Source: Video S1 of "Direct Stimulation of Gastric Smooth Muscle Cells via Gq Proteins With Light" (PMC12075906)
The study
The authors express human Neuropsin (hOPN5), a receptor sensitive to UV light and reported to couple to Gq proteins, in mouse gastric smooth muscle cells, and test what light does to calcium, force and stomach pressure.

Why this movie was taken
It is an additional calcium imaging experiment using illumination of a single cell. Cultured mouse gastric smooth muscle cells on fibronectin-coated glass were transduced with an adeno-associated virus carrying hOPN5 fused to eYFP and filmed on day 9 by confocal microscopy (20x objective). Green is hOPN5/eYFP, imaged once beforehand and superposed on the film, so it carries no time information. Red is the calcium dye Calbryte 630 (brighter when calcium rises), imaged at 0.5 Hz. A 405 nm laser stimulates a small region inside the eYFP-positive cell, indicated by a 10 µm circle. One panel; scale bar 50 µm. There is no printed clock; a "2x speed" label appears in the last frame. Many file frames are repeats.

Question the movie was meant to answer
How does calcium behave over time in the illuminated cell and in the cells around it?

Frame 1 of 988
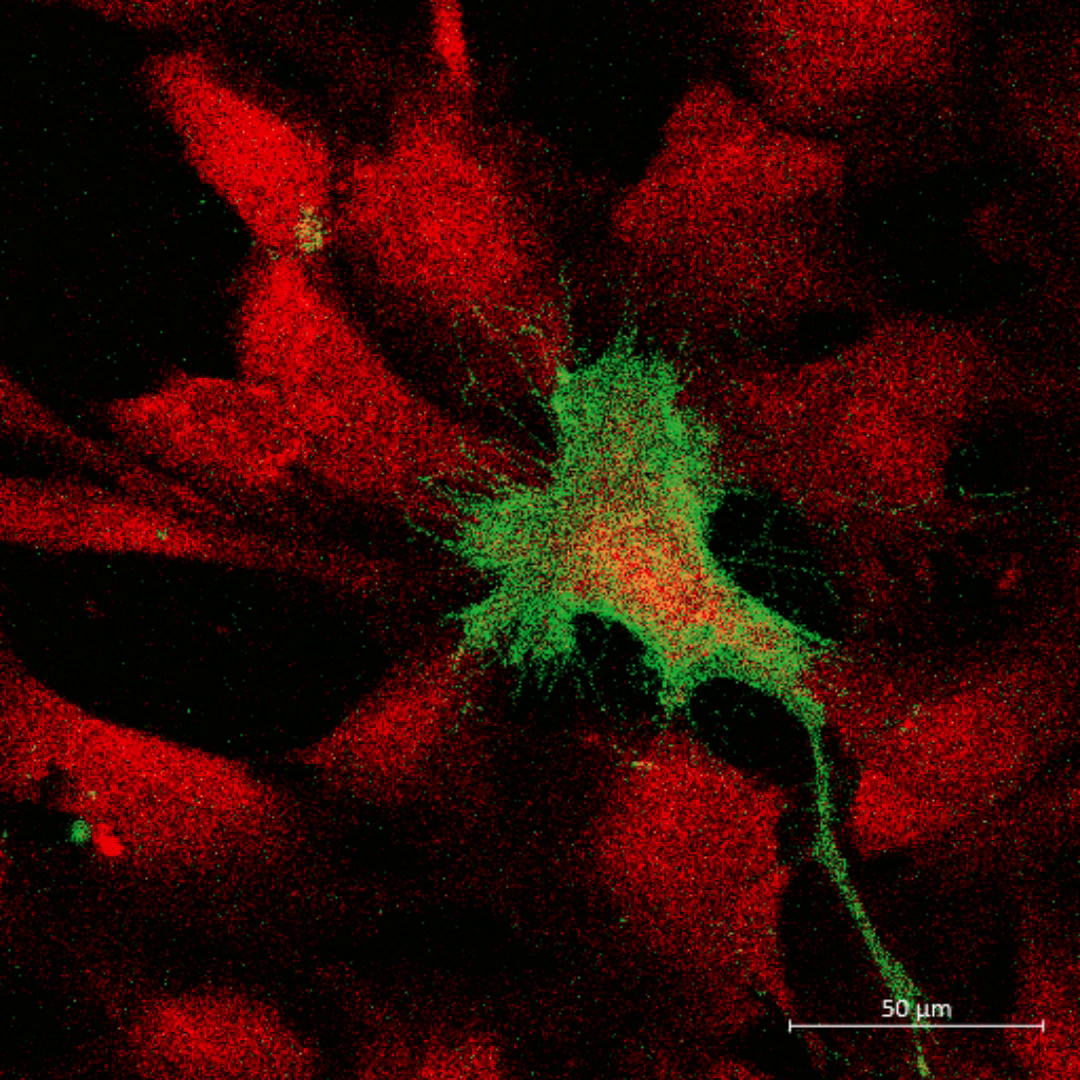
The culture is a loose sheet of gastric smooth muscle cells, in which one cell makes the light-sensitive receptor and most of its neighbours seem to lack it. The hOPN5/eYFP cell carries the receptor out to its margins, into fine filopodia-like or retraction fibres and a long, thin tail, as expected for a membrane protein. Its neighbours show only scattered eYFP specks, so they should not sense the light directly, though expression below detection is possible.

In smooth muscle, Gq receptors are known to activate phospholipase C. The IP3 it makes opens calcium channels in the sarcoplasmic reticulum, and calcium-calmodulin then switches on myosin light-chain kinase, driving contraction. Lighting a spot in this one cell asks whether hOPN5 can start that chain, and whether the signal stays there or reaches cells touching it, for example through gap junctions or released ATP.

The cells are probably at baseline now: no stimulation circle is shown, and Calbryte 630 is moderate and diffuse in nearly all of them. The expressing cell is brightest in its central body and dim in its flat edges, probably because the centre is thicker. Differences between cells may likewise reflect thickness or dye loading, so only changes over time will report calcium.

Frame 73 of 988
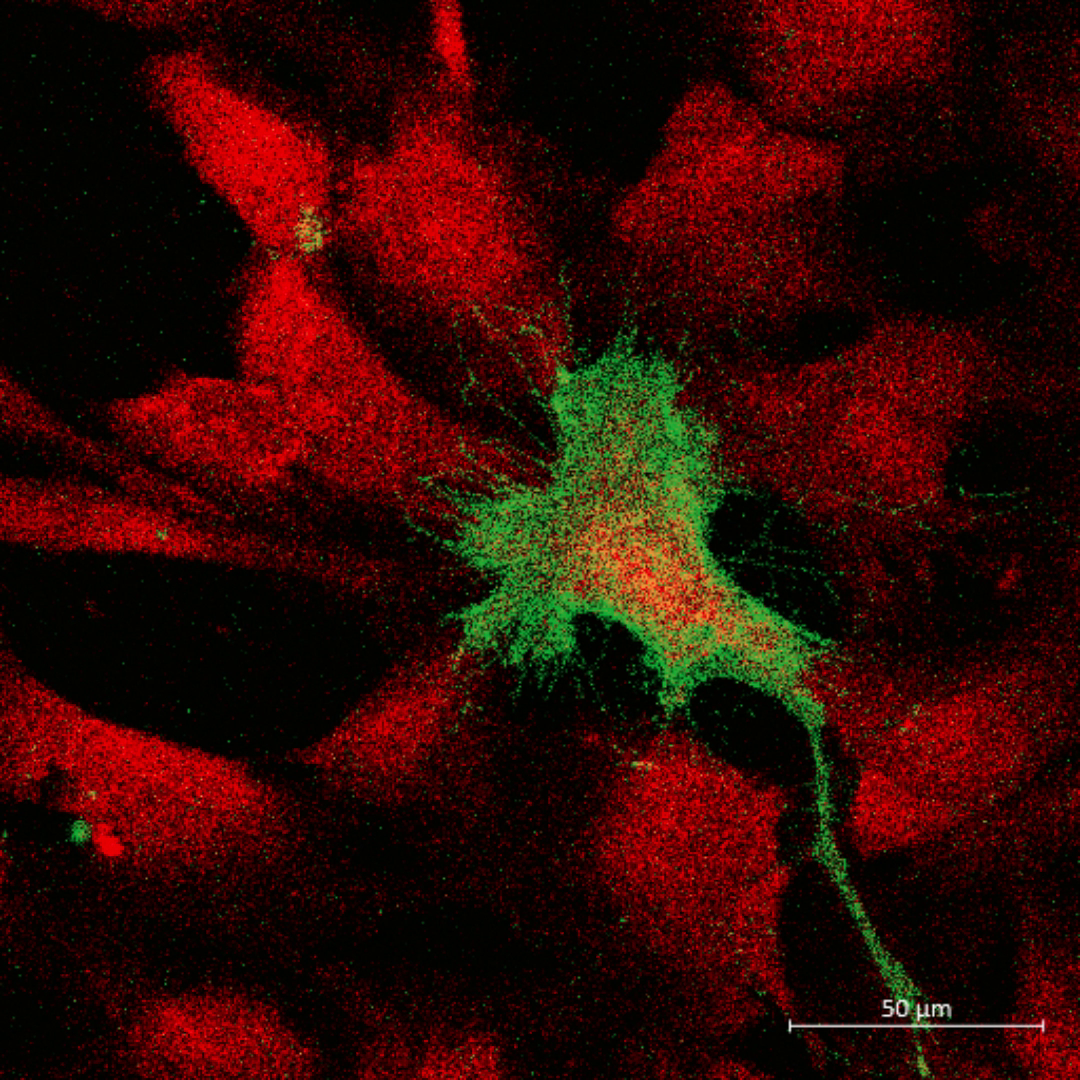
Nothing new can be read about the cells' calcium here, because the film is still holding its opening image. The speckle of Calbryte 630 is the same as in the first frame, in the hOPN5 cell and in every neighbour alike, so this is one repeated picture and not a stretch of recording. It cannot show whether the cells are steady at rest or whether spontaneous transients are absent.

In resting smooth muscle, calcium pumps in the sarcoplasmic reticulum and plasma membrane are known to balance leak and keep cytosolic calcium low, and most of these cells are probably in that state. Only images that differ from one another can test this. They are also needed to tell whether the light used to image the dye drives hOPN5 before the 405 nm spot comes on.

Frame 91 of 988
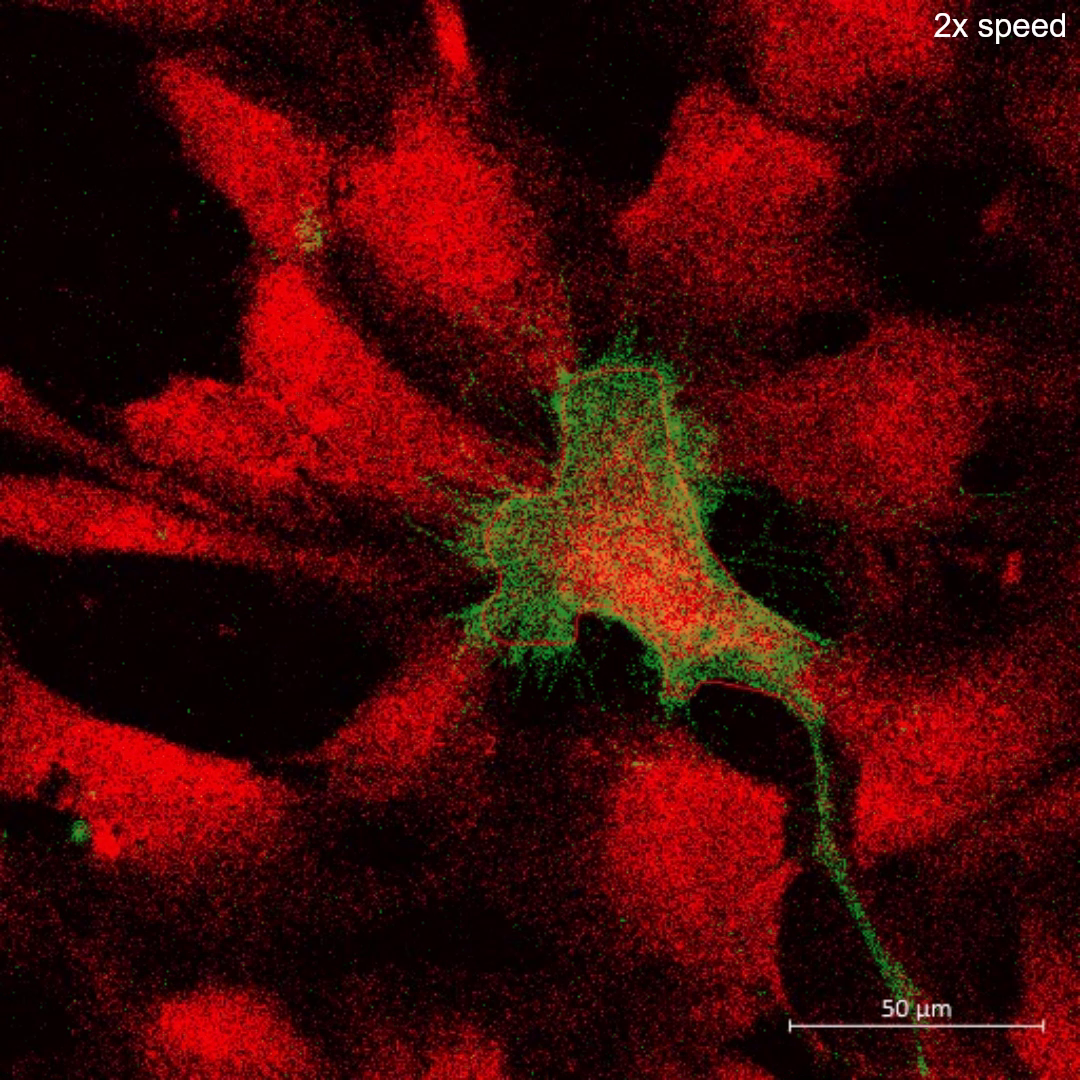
Most of the system has probably not responded to anything. Calbryte 630 steps up by about a third in most neighbours at once, near and far, and the cell-free gaps lighten too. A Gq-driven release should begin in the lit cell and reach touching cells first. No such order is visible and the stimulation spot is not on. The step comes with the "2x speed" label and a fainter eYFP overlay, so it probably marks a change from a held opening image to the recording, with new display settings. The thin outline around the hOPN5 cell, and the faint ring in its upper body where the spot will be aimed, are drawn regions and not membrane.

One cell does differ. The neighbour at the upper left, which does not touch the hOPN5 cell, becomes dimmer while all the others become brighter. It may have held raised calcium when the opening image was taken and lost some since. A focus difference over an unknown gap is the alternative.

The baseline for comparison starts here.

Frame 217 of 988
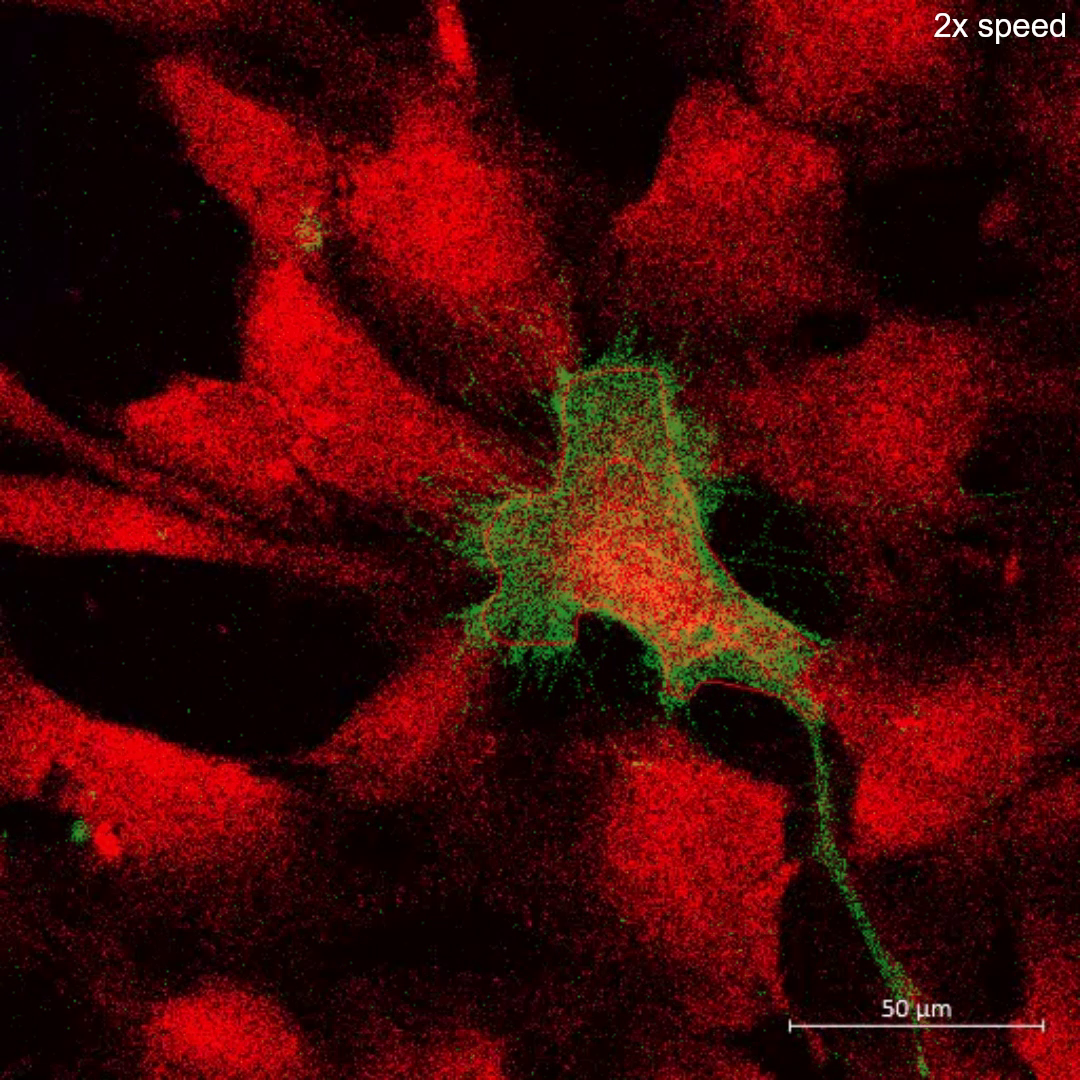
Nearly all the cells are resting: neither the hOPN5 cell nor the neighbours around it produce a calcium transient, and no wave passes between them. Calbryte 630 stays brightest in the hOPN5 cell's thick centre and dim in its flat edges, and its regional signal changes by no more than a few per cent. The spot is not on. Because the fine speckle now changes from image to image, about every 2 s if the stated rate holds, this is live recording and the first usable baseline.

Pumps in the sarcoplasmic reticulum and plasma membrane are probably keeping pace with calcium leak. The quiet hOPN5 cell also suggests that the light used to image the dye does not drive the receptor strongly, though weak, steady signalling would not show.

The one exception is the upper-left neighbour, whose signal slips by about 3–4% during the first part of the interval and then levels off. The other neighbours stay within about 1%, so general bleaching or focus drift is unlikely to explain it. It is perhaps the end of a small calcium rise of its own. The cells keep their positions, with no visible contraction.

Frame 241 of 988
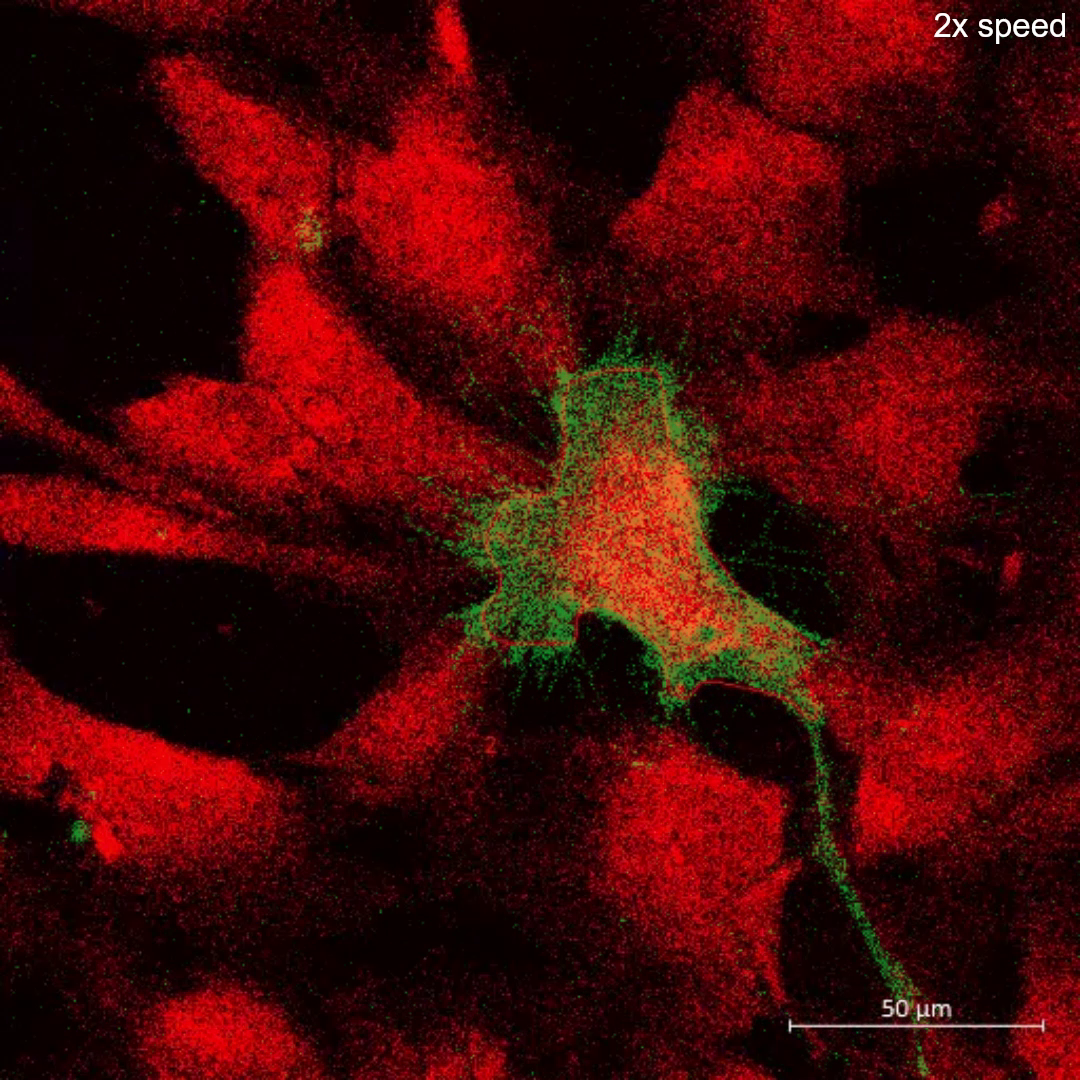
The hOPN5 cell responds to light: its calcium rises after the first 405 nm spot. The circle covers the upper part of its body for two successive images, about 4 s if they are 2 s apart, and the cytosol around it stays at rest in both. In the next image the circle is gone and Calbryte 630 is up by about a third to a half at the site and within 10 µm of it, reaching the nearby right margin and spreading down toward the thick centre. The top lobe has barely begun to rise, and the left flat edge is still at rest.

This fits hOPN5 activating Gq and phospholipase C, with IP3 probably releasing calcium from the sarcoplasmic reticulum near the lit membrane. A lag of about one or two images would suit such a chain, although the time of the laser pulse within the circle's display is unknown. A direct laser effect could contribute, and the fixed eYFP overlay cannot reveal shape change.

No neighbour brightens, so any intercellular signal has not raised their calcium detectably.

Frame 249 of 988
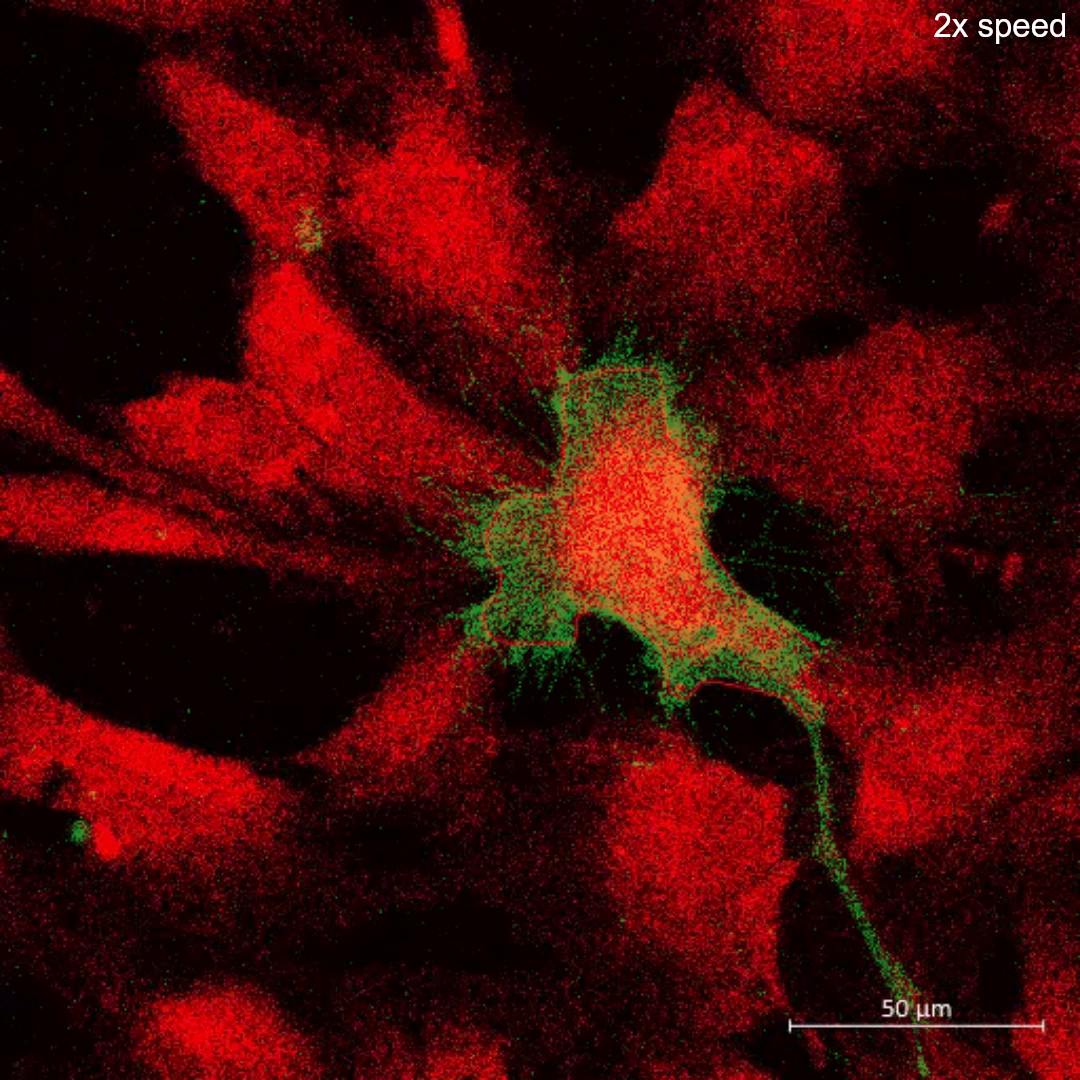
The hOPN5 cell's calcium response has grown from a local rise to one filling most of its upper and central body. With the circle gone, Calbryte 630 steps up again in the next distinct image, nearly doubling at the lit site and pushing into the lower part of the top lobe. The front toward the tail has reached roughly 20 µm from the spot. Beyond it, the arm and tail base are still at resting level, and the left flat edge has risen only slightly, so calcium has not yet got there.

A rise that continues after the light fits signalling that outlasts the flash downstream of the receptor. IP3 probably diffuses through the cytosol, and released calcium sensitises further IP3 receptors, recruiting store beyond the lit spot. Calcium entry could add to this, and laser injury is not excluded.

No neighbour brightens, even those against the expressing cell. Softened fine detail in several suggests a small focus shift, but that alone would not brighten this one cell so selectively.

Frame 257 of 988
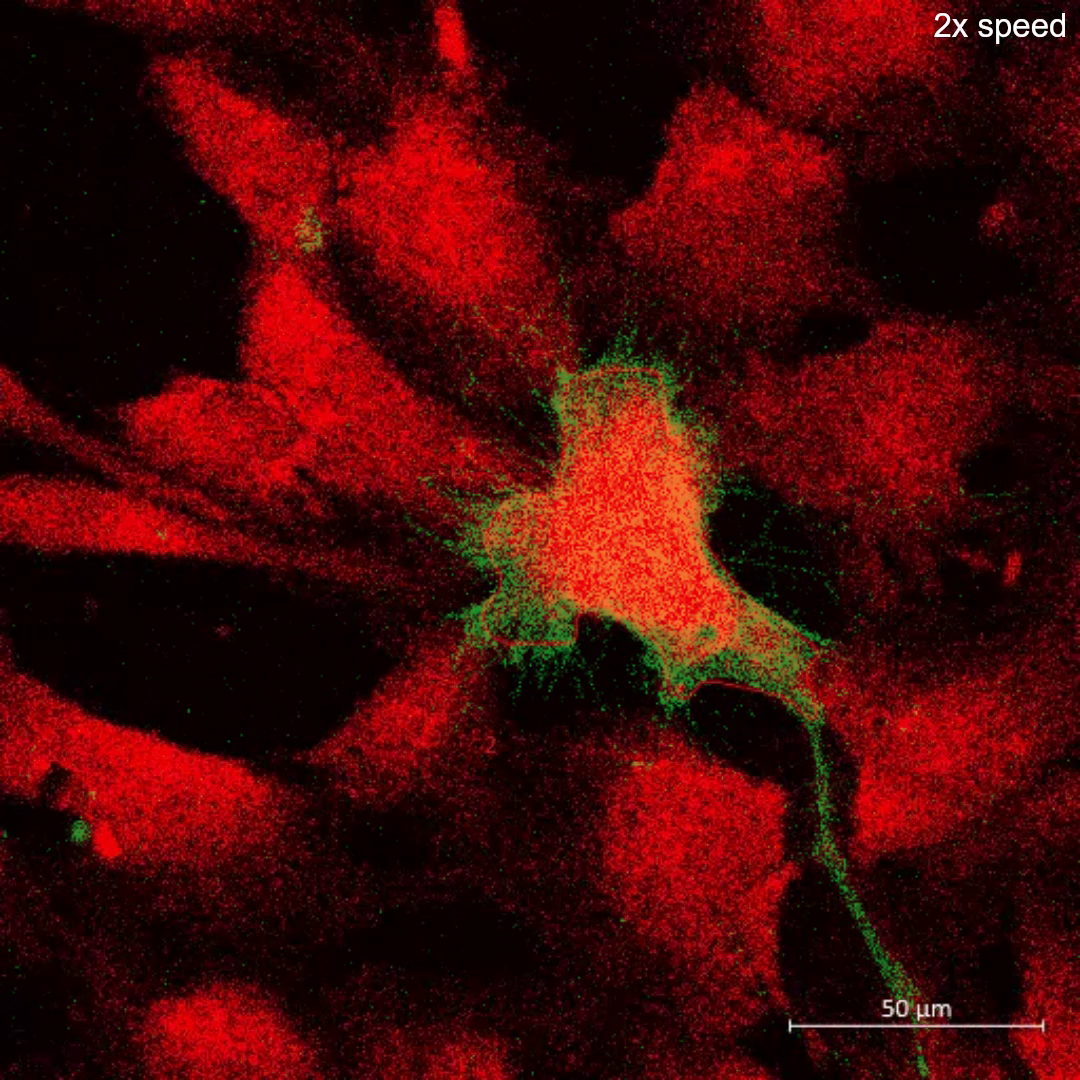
Calcium is still climbing in the hOPN5 cell and has now moved into its periphery. In a single step between distinct images, Calbryte 630 brightens through the whole thick body to the display ceiling, reaches about two and a half times rest in the top lobe and nearly doubles in the upper part of the left flat edge. The front toward the tail advances from about 20 to 30 µm from the spot. The lower left edge has only started to rise, and the tail base is still at rest. The rise again comes with no circle visible, so signalling probably outlasts the flash, with IP3 and calcium-triggered release recruiting more store and calcium diffusing into the flat margins. Calcium entry, or thickening as the cell contracts, could add to the signal.

Neighbours show no wave. Their whole-cell signal stays within about 2% of its level before the flash, including the cells above and to the upper right. Edges sharpen in several of them, as expected from a small focus shift. A response below that size cannot be excluded.

